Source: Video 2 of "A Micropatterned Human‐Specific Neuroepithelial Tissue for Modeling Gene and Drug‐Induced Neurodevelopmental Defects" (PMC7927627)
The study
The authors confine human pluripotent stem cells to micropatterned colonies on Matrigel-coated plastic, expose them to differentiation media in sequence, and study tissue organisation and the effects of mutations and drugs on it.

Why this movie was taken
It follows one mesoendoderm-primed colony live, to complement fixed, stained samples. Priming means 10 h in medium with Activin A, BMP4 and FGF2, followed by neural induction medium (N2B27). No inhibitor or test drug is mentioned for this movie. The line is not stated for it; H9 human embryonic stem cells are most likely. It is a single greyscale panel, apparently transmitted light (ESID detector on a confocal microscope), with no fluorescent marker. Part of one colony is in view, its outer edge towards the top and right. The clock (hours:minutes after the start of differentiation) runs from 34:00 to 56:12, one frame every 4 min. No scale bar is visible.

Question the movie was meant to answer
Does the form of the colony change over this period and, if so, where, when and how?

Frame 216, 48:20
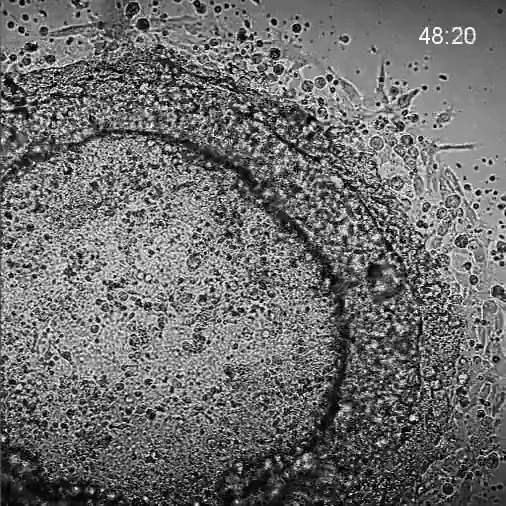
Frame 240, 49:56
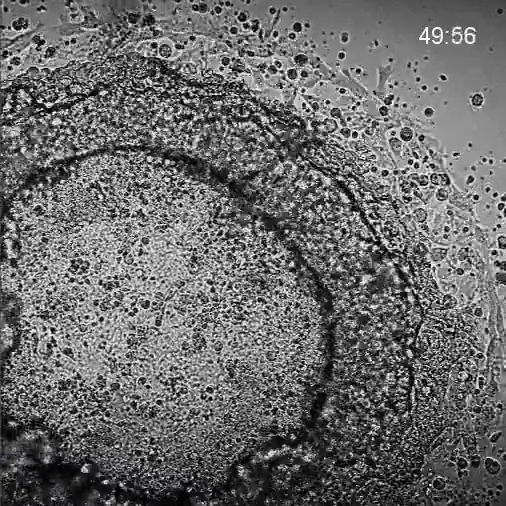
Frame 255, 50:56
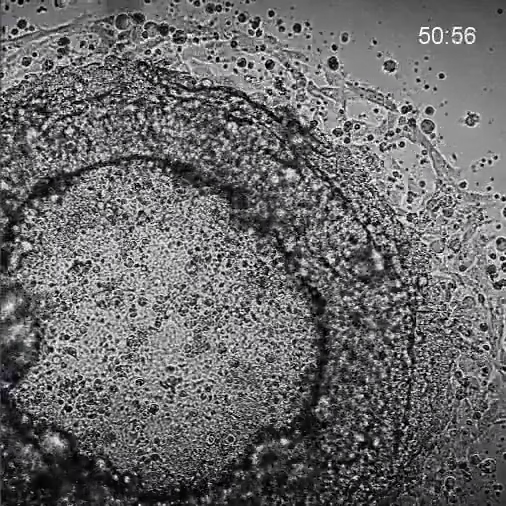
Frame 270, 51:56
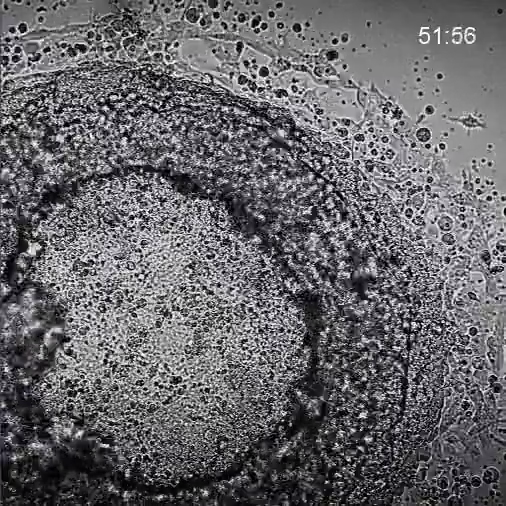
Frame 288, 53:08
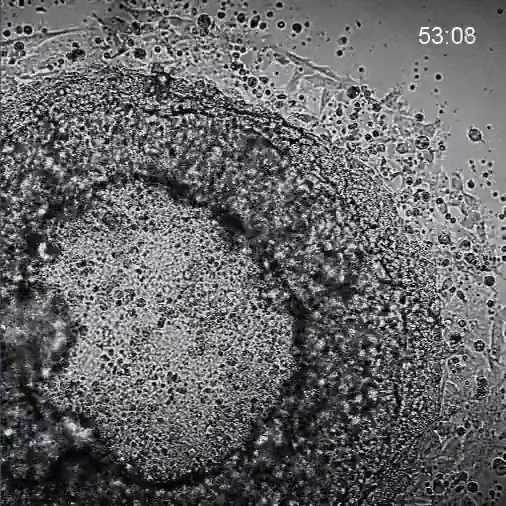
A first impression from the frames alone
The belt appears to cover a nearly static epithelium instead of squeezing it to the centre. Seen: the exposed disc shrinks to a small oval, yet its dark bodies barely move as the fold reaches them, and the disc shows no progressive buckling or tear. Belt tissue behind the edge moves centreward. Established: purse-string closure or in-plane contraction should draw the surrounded sheet together or close a gap, but here there is no gap to close. Inference: the rim rolls or slides over a living sheet, so the apical faces may come to oppose each other and trap a lumen. This would be closure by covering, not by ingression or constriction. The fate of the covered cells is not known. The bodies may lie loose on the surface and under-report movement beneath.

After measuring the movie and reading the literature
Stem-cell fold crosses a slow-moving floor
In one patterned human stem-cell colony, the inner edge of a fold advances over the central cell sheet much faster than most of that sheet moves, although the strip just ahead of the edge is drawn inward with it.

Does the fold in this stem-cell colony squeeze the centre together, or cover it? Two limits come first: there is one colony, and no depth information, so where disc cells go at the fold edge is not seen.

The first reader said that bodies barely move even as the fold reaches them. That fails close to the fold. Of 79 usable tracks starting 15-60 px from the edge, 46 moved at a quarter of edge speed or more. Farther away it holds: 86 of 88 tracks starting at least 60 px away were slower than a quarter of edge speed. My first tracker lost sub-pixel motion and overstated the stillness. The corrected tracker recognises an imposed 3%/h contraction, where only 21 of 170 tracks remained slow, against 119 of 167 in the real movie.

The edge advances about 9 px/h and outpaces disc tissue 30-90 px ahead in 10 of 10 sectors. The disc converges at only 0.9-1.8%/h. Bodies show no rising pile-up ahead of the edge. Image freezing and drift do not explain this. However, only 22 of 182 tracks were followed until crossed by the edge, and 109 were lost; disappearance beneath it remains inference.

Covering is the best explanation, at about 75%, mainly because fixed sections from the paper show it. At 56 h a fold overhangs a continuous SOX2+ floor, with a cleft between. ZO-1 lines that cleft. Openings seen at 56 h are gone by 72 h in control iPSC and H1 colonies, and an internal space is present at 120 h.

Mechanism is untested. A hinge that moves inward and recruits floor would fit the near-edge motion and may contribute. Tank-tread rolling is not supported, since the belt surface moves more slowly than the tip, though that measurement is noisier. Constriction is not ruled out: a contractile rim on an overhang need not pull the floor, and the paper associates failed folding with reduced ppMLC.

The source text describes peripheral epithelium folding toward the centre and cites this movie as confirmation. The nearest other paper opened reports micropatterned folds converging on a lumen. What is left as new is the live speed profile: a fast tip, a slower belt, a drawn-in near strip and an almost still far floor, in one colony. That is a modest addition to an arrangement already published.

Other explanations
1. A moving hinge recruits floor into the fold. For: near-edge tissue is drawn inward (46 of 79). Against as sole process: the hinge is set back from the tip with floor below it in fixed sections. Main process about 20%; some contribution about 50%.
2. Whole-disc contraction closes the opening. Against: 0.9-1.8%/h, mostly near the edge; imposed 3%/h and 6%/h were clearly detected. As main process under 5%; a small convergence is real.
3. Bodies are loose and under-report the sheet. Whole-texture matching agrees, but that texture may include the same surface material; nuclei are not visible. About 10%, untested.
4. Drift or codec freezing. Against: checks, and motion differs with distance from the edge in the same frames. Under 3%.
5. Purse string at the overhang rim. Compatible with covering; undecided.

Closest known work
Nearest: PMC7927627 (source, opened) has the same geometry and end state in fixed sections; it lacks live kinematics, which is all that is left as new.
PMC12570318 (opened by keyword): micropatterned neuroepithelial folds 'project and converge' to one lumen, with time-lapse; Matrigel scaffold and no mesoendoderm priming; no floor tracking in the passages read.
PMC9033270 (opened by keyword): neuruloid closure of the central PAX6+ area; different lineages; no floor tracking in the passages read.
PMC13341112 (opened by keyword): anterior neural tube organoids; different geometry.
PMC4585749 (abstract only): hESC colony edges have higher myosin activity; folding not mentioned there.

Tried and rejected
First body tracker discarded sub-pixel motion and made near bodies look too still; replaced by a check with a positive control. My earlier '30 px' limit for near-edge drift was too narrow: tracks starting 30-60 px away also move as the edge nears. Vanishing at the edge: not established (109 of 182 tracks lost). Debris as drift reference: rejected. Automatic edge failed at a few angles, so median-filtered. Belt flow at lag 8 rejected as decorrelated. No length scale set, since the colony diameter is not stated.

